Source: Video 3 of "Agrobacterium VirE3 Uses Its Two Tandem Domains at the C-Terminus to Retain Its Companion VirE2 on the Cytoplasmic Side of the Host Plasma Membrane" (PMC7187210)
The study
Agrobacterium tumefaciens delivers T-DNA and several virulence proteins into plant cells. The authors label two delivered proteins, VirE2 (which binds single-stranded DNA) and VirE3, to study how they behave and interact inside living Nicotiana benthamiana leaf cells.

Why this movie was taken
It is one of three movies of VirE2, made with bacteria carrying wild-type VirE3, VirE3 lacking two C-terminal domains, or no VirE3. This one should be the strain without VirE3 (EHA105virE2::GFP11ΔVirE3), infiltrated into leaves of the transgenic line Nb308A, which expresses GFP1-10 and DsRed. Green is VirE2-GFPcomp: VirE2 carries the GFP11 tag and fluoresces when it joins GFP1-10 in the plant cell. Red is DsRed, which indicates cellular structures, including cell borders. Single merged panel, spinning-disk confocal, two days after infiltration. Printed clock runs from 0 to 2 min 42 s; 43 frames, about 3.9 s apart if evenly spaced. Scale bar 20 µm.

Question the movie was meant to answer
Where is VirE2 in the host cells when VirE3 is absent, and does its position change over time?

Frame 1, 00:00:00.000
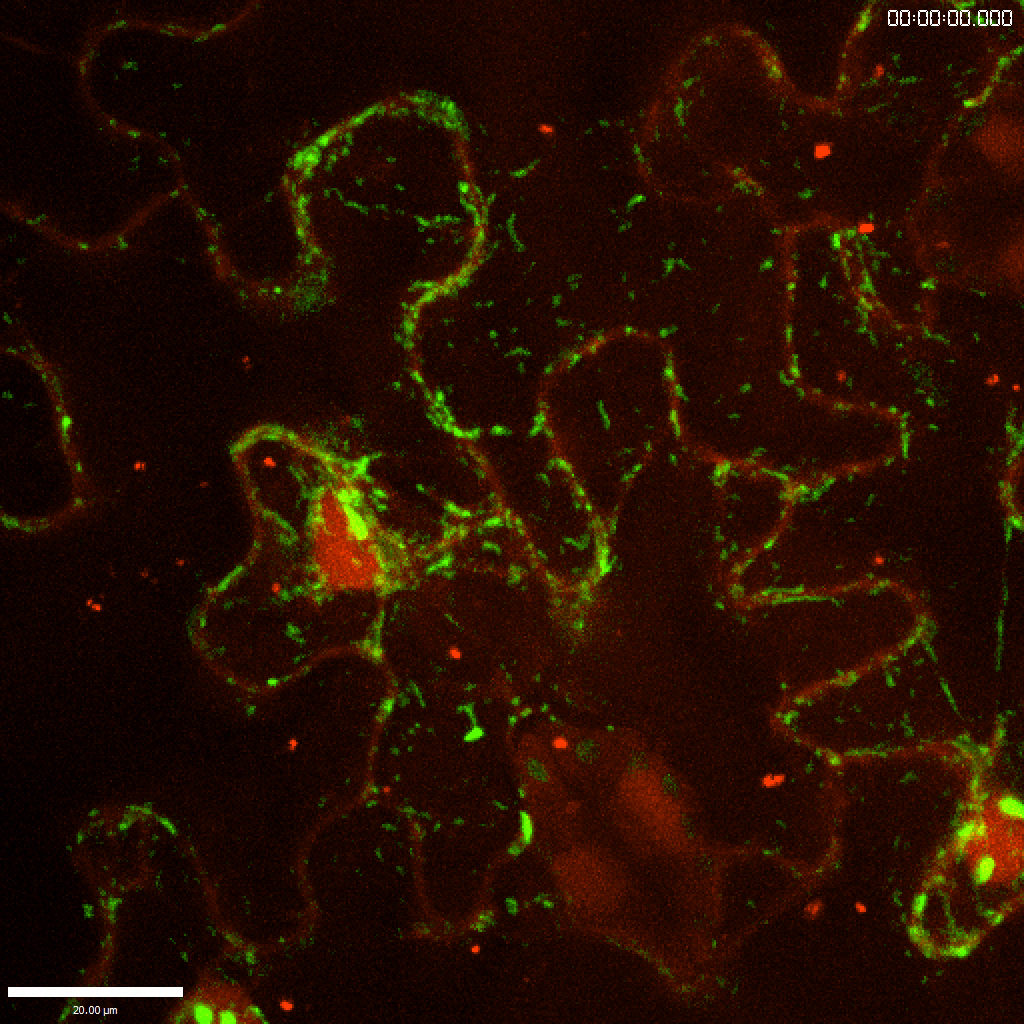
These are epidermal pavement cells of a *Nicotiana benthamiana* leaf, interlocked like jigsaw pieces. In such cells a large vacuole normally presses the cytoplasm into a thin layer beneath the plasma membrane, linked by strands to the cytoplasm around the nucleus, and actin-myosin streaming carries cargo through it. DsRed marks this cytoplasm along the lobed borders and fills the nuclei. *Agrobacterium* injects VirE2 through its type IV secretion system, and only delivered VirE2-GFP11 that meets the plant's GFP1-10 fluoresces, so the signal reports protein already inside the host. In other work, delivered VirE2 moves along an ER-actin network (PMC5824935), though threads tied to microtubules are reported in yeast and *Arabidopsis* protoplasts (PMC3937733). VirE3 binds VirE2; it has been proposed to help nuclear import, and the two also interact at the plasma membrane (PMC8639510). Without VirE3, then, either nuclear entry or retention at the cell edge could change.

Two days after infiltration, VirE2 has already reached many cells. It forms dots and short filaments along the cell edges and across the cortical cytoplasm, some aligned in strands, and it crowds around the central nucleus. Larger, brighter bodies overlap this nucleus and two at the field's edges; one optical section cannot tell whether they lie inside or against it. A pair of probable guard cells carries little VirE2. Strand alignment suggests cytoskeletal or ER association, but movement cannot yet be judged.

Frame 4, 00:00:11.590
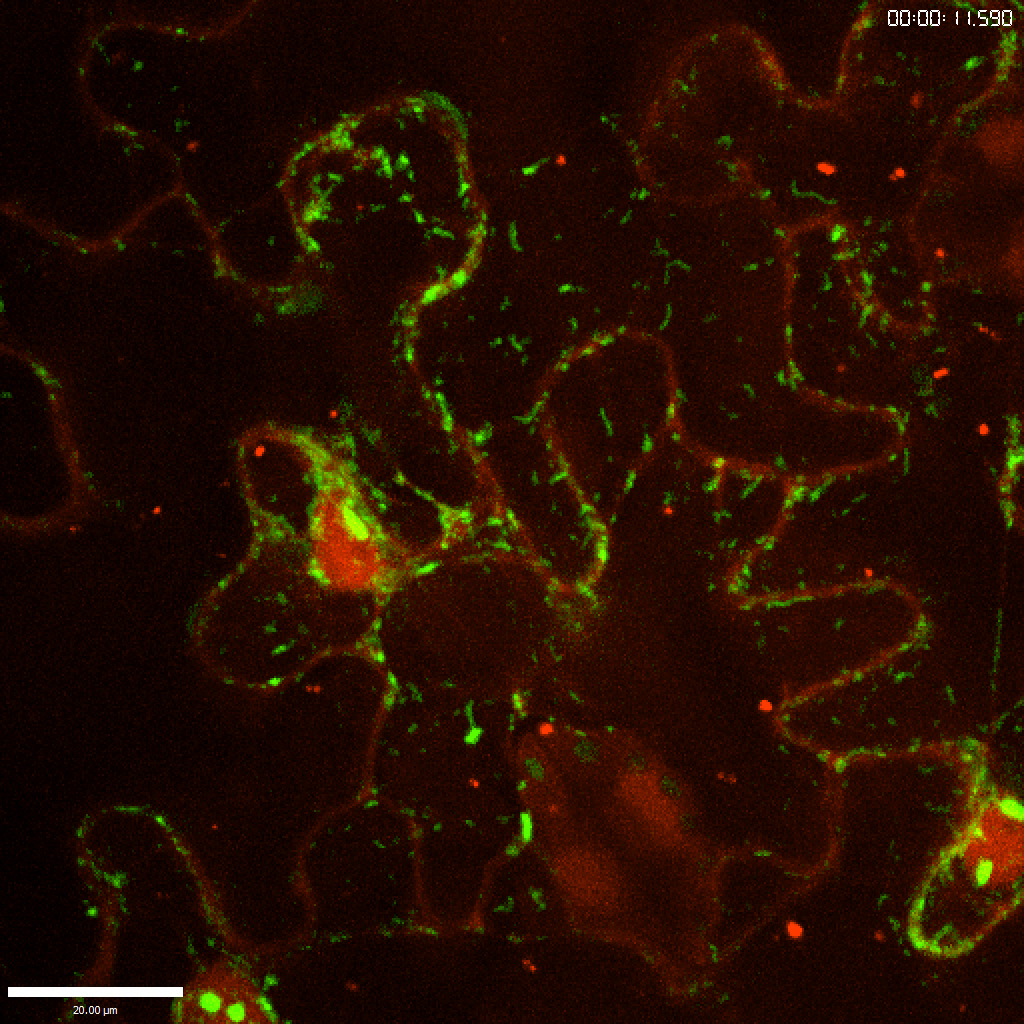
Streaming cytoplasm is probably carrying much of the cortical VirE2, while other VirE2 stays anchored. In the upper lobe, VirE2 packed against the cell border at the start peels inward within four seconds, then spreads as separate dots and short filaments several micrometres into the lobe. The cell outlines hold still, so this is not sample drift, and the speed, roughly a micrometre per second or less, fits actin-myosin transport. Near the central nucleus, scattered VirE2 gives way to a thin strand meeting a DsRed-containing junction, as if a cytoplasmic strand is being remodelled. Flow through the focal plane could account for some of the appearances and losses.

A short filament in a neighbouring lobe and the bright body beside the guard cells barely move. At the lower edge, two large bodies shift together with their nucleus by about a micrometre, so they are probably attached to it or inside it. VirE2 shows no net movement toward the nuclei yet.

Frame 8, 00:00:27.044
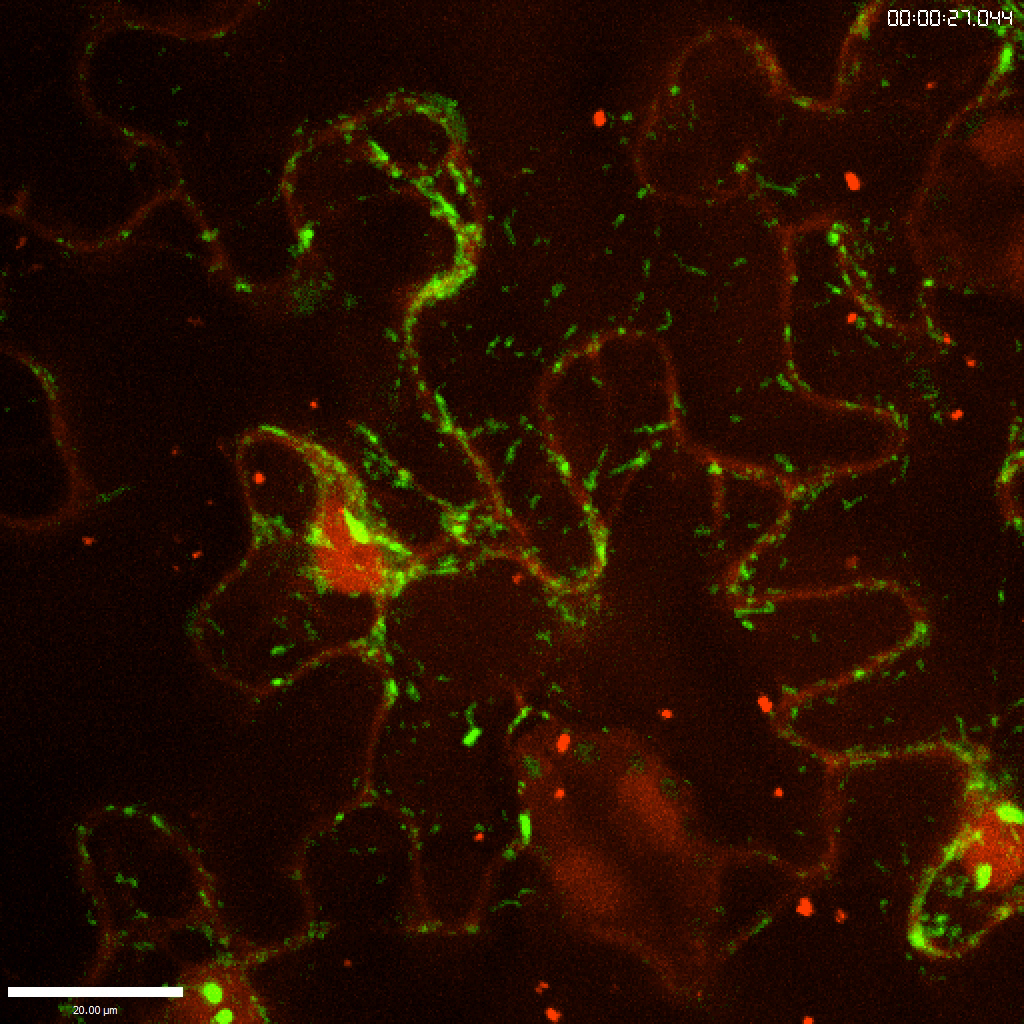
The cytoplasm of the upper lobe is gathering into strands and taking VirE2 with it. VirE2 first spreads across the lobe, lines up within about eight seconds along strands that also hold DsRed, then concentrates in one bundle joining the border at the lobe's neck, while the opposite side loses much of its signal. This supports carriage by streaming, probably along actin bundles, though VirE2 may ride on ER or another membrane. Strands near the central nucleus also rearrange. A row of VirE2 dots again bridges two nearby borders, at about the place it did in the first frames, so a route can empty and refill without being lost.

The two bodies at the lower nucleus keep their roughly 3 µm spacing while the line between them turns by some 40 degrees. The nucleus is probably rotating or tilting with them, which strengthens the case for attachment without settling inside versus outside. The central nucleus's body and the one beside the guard cells stay put, and cytoplasmic VirE2 still shows no net nuclear gathering.

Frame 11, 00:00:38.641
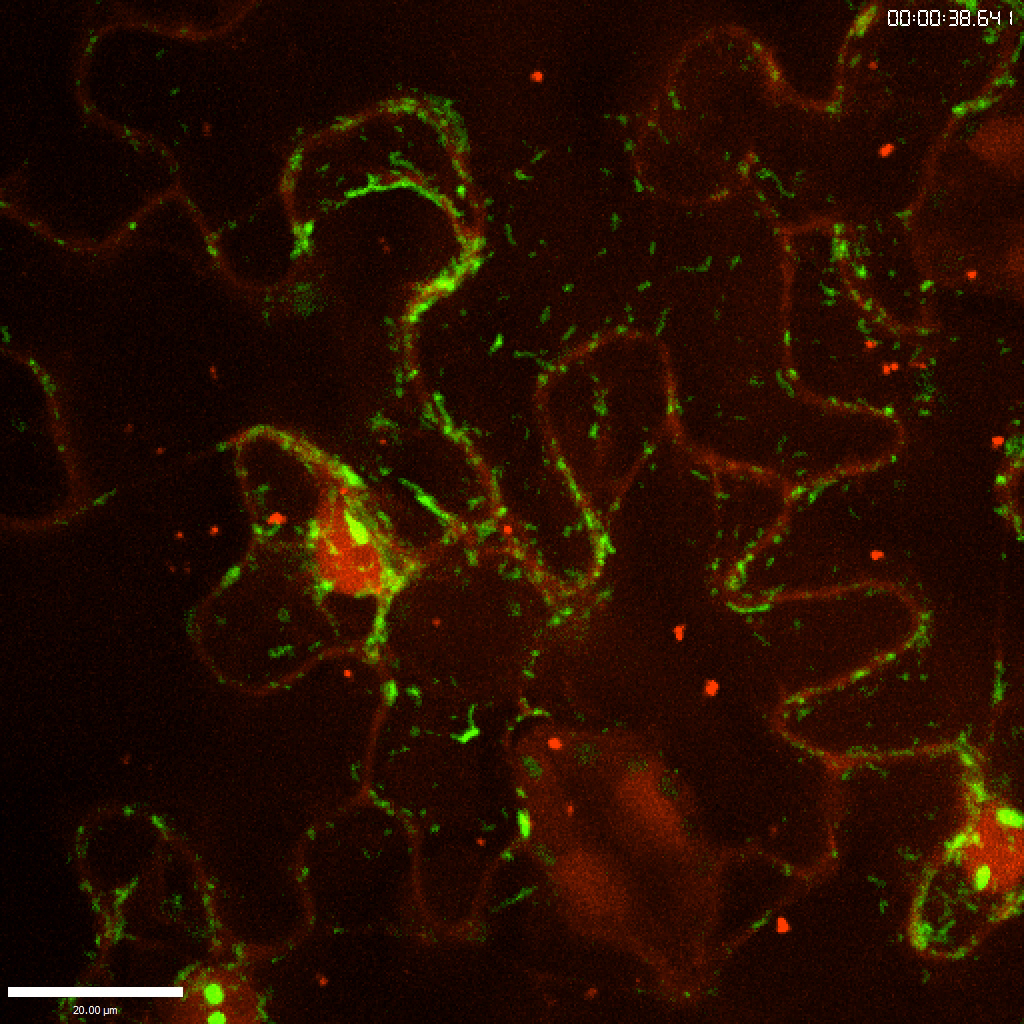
The cytoplasmic strand in the upper lobe is moving sideways as well as carrying VirE2. The bundle along one side gives way to a thinner network, and within about twelve seconds VirE2 lies on a nearly continuous arc roughly 15 µm long, running from the neck across the lobe. Actin bundles probably reposition the strand while myosin moves material along it, though VirE2 may be reloading onto a different strand. Beside the central nucleus, scattered VirE2 first clusters, then stretches into a filament along a strand. A faint DsRed strand is also starting to span the cell left of the central nucleus, where none was visible at the start, with VirE2 dots at its ends.

The bodies at the central and right-hand nuclei hold position. The pair at the lower nucleus keeps turning, by about another 20 degrees at unchanged spacing, as expected if both are fixed to one rotating nucleus. The filament near the guard cells bends in place, as if tethered at its thick end. Fixed dim patches in the guard cells are probably plastid autofluorescence rather than VirE2. VirE2 is redistributing within the cytoplasm, with no visible nuclear gain.

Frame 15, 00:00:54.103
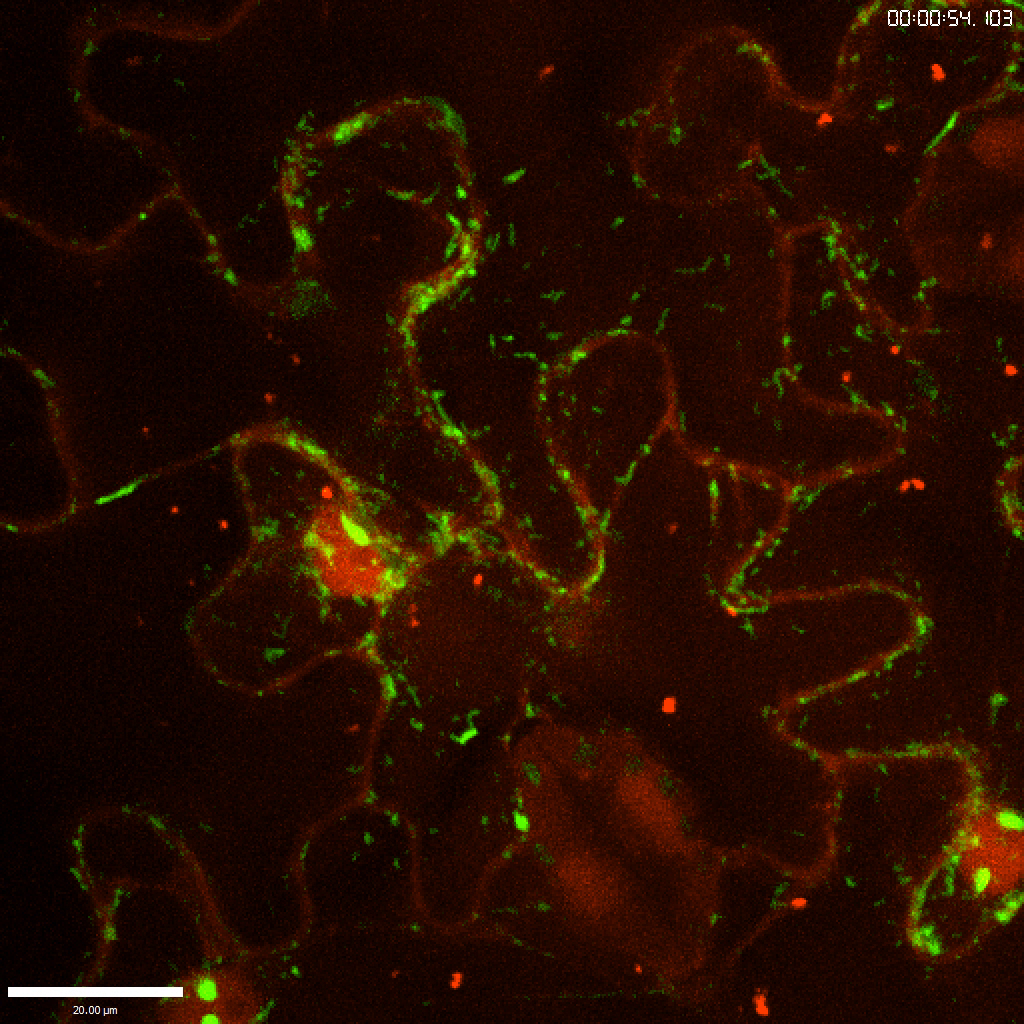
VirE2 is moving off the cytoplasmic strand in the upper lobe, and the strand briefly outlasts its cargo. The long arc breaks up within four seconds into a compact piece near its far end and a separate branch. By 46 s much of the DsRed strand carries little VirE2, so VirE2 is probably moving along the strand, or on and off it, rather than being a fixed part of it. At 50 s two filaments converge on the neck, and four seconds later only short fragments remain. Meanwhile patches build up along the opposite border, although their route there cannot be traced.

A new cytoplasmic strand is establishing itself between the left-hand border and the edge near the central nucleus, and VirE2 uses it at once. Its DsRed roughly doubles from the level before it appeared; VirE2 dots line its length by 42 s and a filament about 5 µm long occupies it by now. The strand has probably extended across the vacuole, though it could have moved into the focal plane.

The bodies at the nuclei persist, with only a slight shift in the lower pair. The body beside the guard cells shortens from about 3.5 to 2.6 µm, so even stationary VirE2 can remodel. Cytoplasmic rearrangement is still not feeding visible nuclear accumulation.

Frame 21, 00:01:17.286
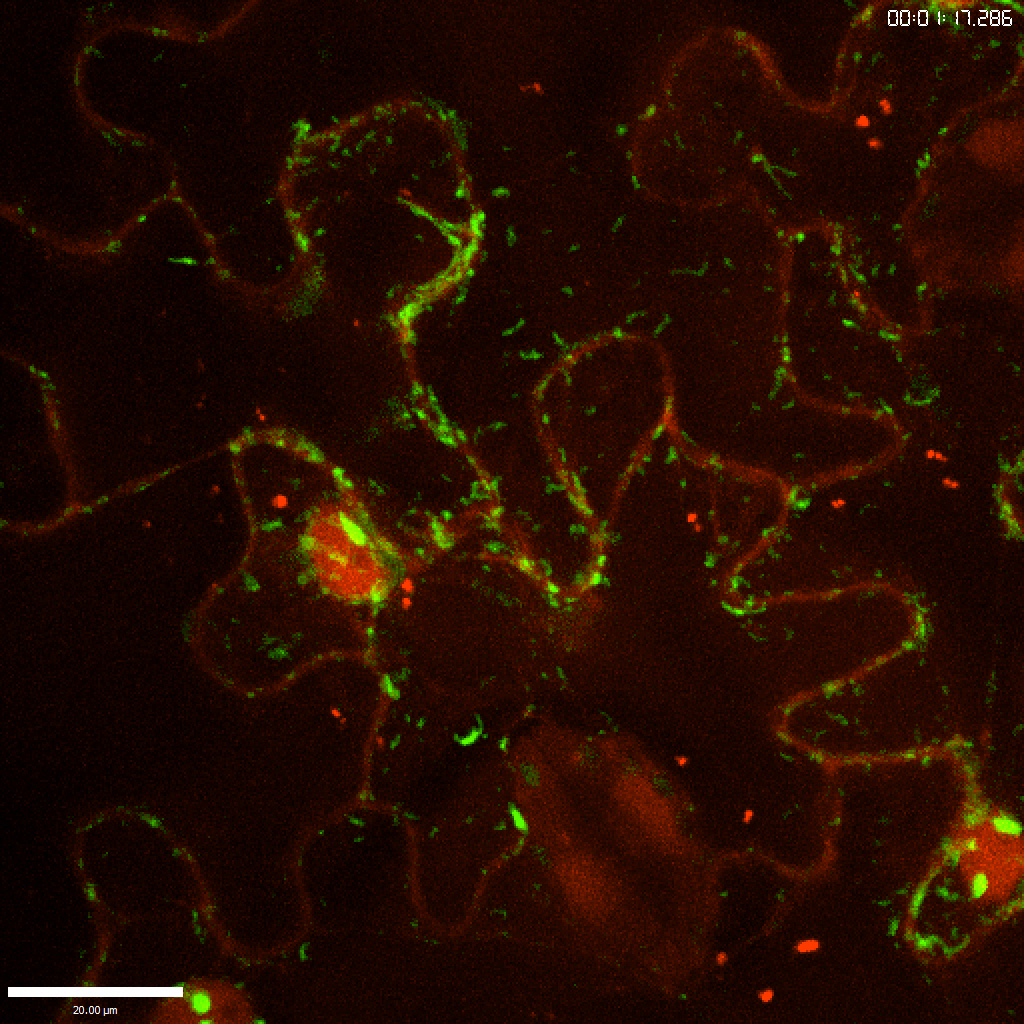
The upper lobe's cytoplasmic strand reloads with VirE2 and then empties again. Short fragments near the neck lengthen until, at about 66 s, VirE2 lines a path reaching across the lobe. Four seconds later most of that signal is a thick piece near the neck, and by now only a short fork joins the VirE2-rich border there. This looks like repeated traffic on one route, probably streaming along actin, though sideways strand movement could contribute.

On the newly formed strand left of the central nucleus, the VirE2 filament lies about 4 µm nearer the nucleus at 58 s and is splitting in two. Four seconds later it is gone, with VirE2 piled at the strand's opposite end and only dots between. Either the cargo reversed quickly or different material arrived; frames four seconds apart cannot tell. The DsRed strand itself persists, so it is a standing route.

The lower nucleus and its two bodies move together by roughly 1.5 µm, strengthening the case for attachment or enclosure. The tethered filament near the guard cells curls in place. Faint VirE2 threads now overlie the central nucleus, but they could be cytoplasm above or below it; clear nuclear accumulation is still absent.

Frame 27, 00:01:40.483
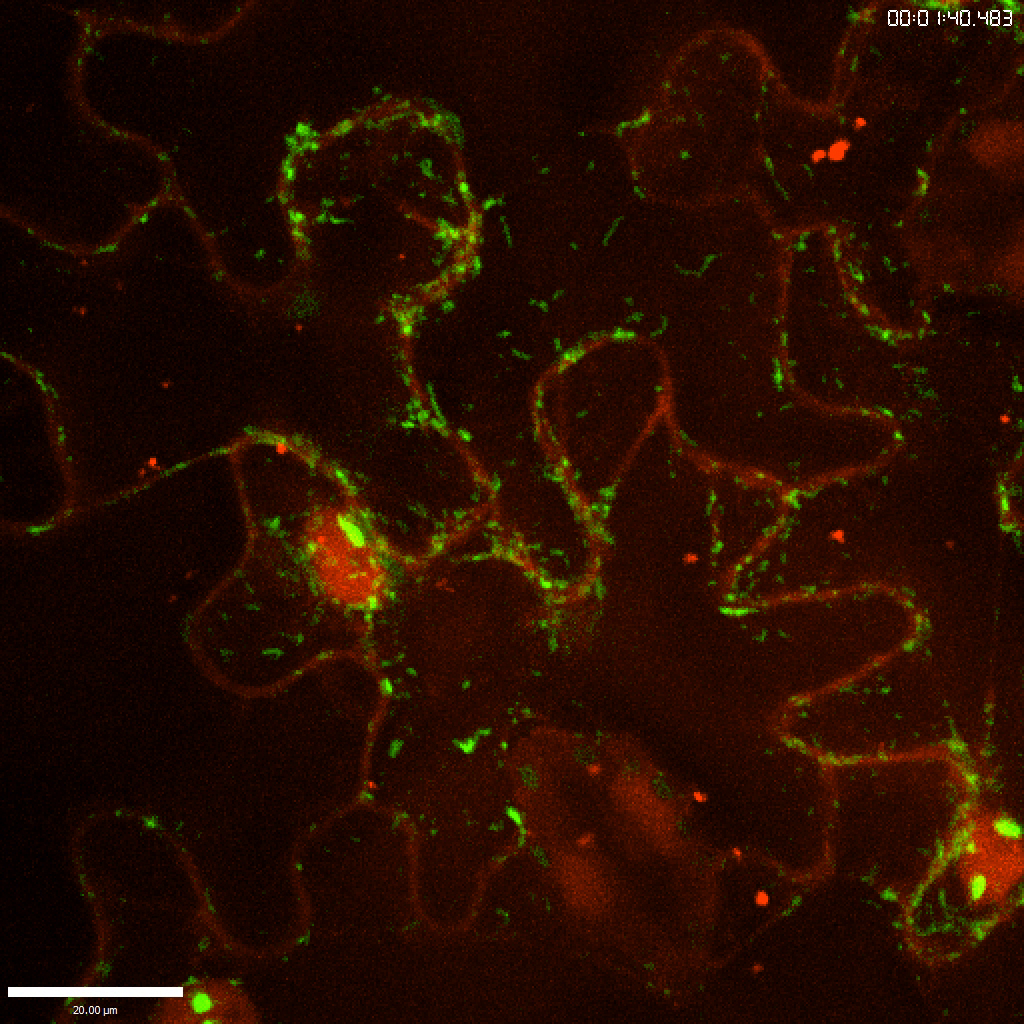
VirE2 in the upper lobe is spreading out from its neck. The dense band on that border breaks into separate dots while patches build up along the top and opposite borders, and the fork shrinks to a stub although its DsRed strand remains. Streaming around the cortex probably redistributes it, though some may have left the focal plane. Elsewhere, VirE2 dots line up along a thin DsRed strand in the right-hand cell, and threads fan out below the junction right of the central nucleus.

Small bright bodies in the DsRed channel, with little VirE2, change place in nearly every frame. Their identity is unclear, but VirE2 is evidently not riding on them.

The filament near the guard cells writhes without travelling, as expected of a flexible, anchored assembly pushed by moving cytoplasm. The thick body on the border beside the guard cells, steady until recently, is now drawn out along that border into a curved piece about 4 µm long, so it too is deformable. The bodies at the nuclei keep their places, and the threads over the central nucleus have thinned to a few short pieces, which favours overlying cytoplasm. VirE2 still shows no visible nuclear gain.

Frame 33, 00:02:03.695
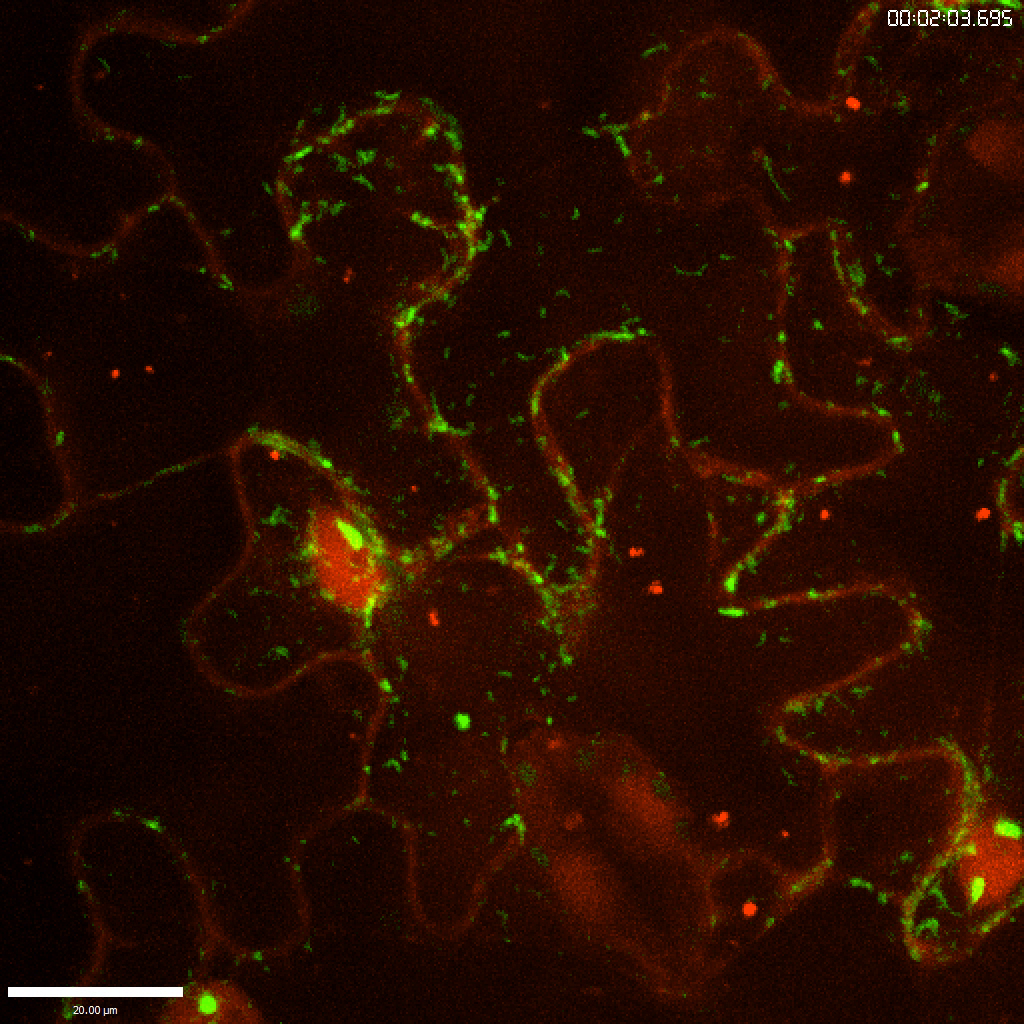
VirE2 in the upper lobe goes through another load-and-disperse cycle, again suggesting repeated streaming traffic, probably actin-based. The stub near the neck lengthens along its DsRed strand, thickens into a bright bundle by about 112 s, then breaks up, leaving a short piece on the strand and fragments across the lobe. Right of centre, the row of VirE2 dots thins while its DsRed strand remains. VirE2 brightens on the adjacent border, possibly receiving some of it, but an anchored bar just below never moves.

The flexible filament left of the guard cells changes into a compact body about 2 µm across and shifts by a similar distance. It may have coiled up or turned end-on to the focal plane, so its tether is looser than I thought. The body on the guard-cell border does the reverse: it breaks into two pieces by about 108 s, rejoins as a hook and dims, as if a dense VirE2 deposit is loosening.

DsRed-rich cytoplasm thickens at the junction right of the guard cells with little VirE2, showing that cytoplasm and VirE2 need not accumulate together. The bodies at the central and right-hand nuclei stay put; VirE2 still shows no clear nuclear gain.

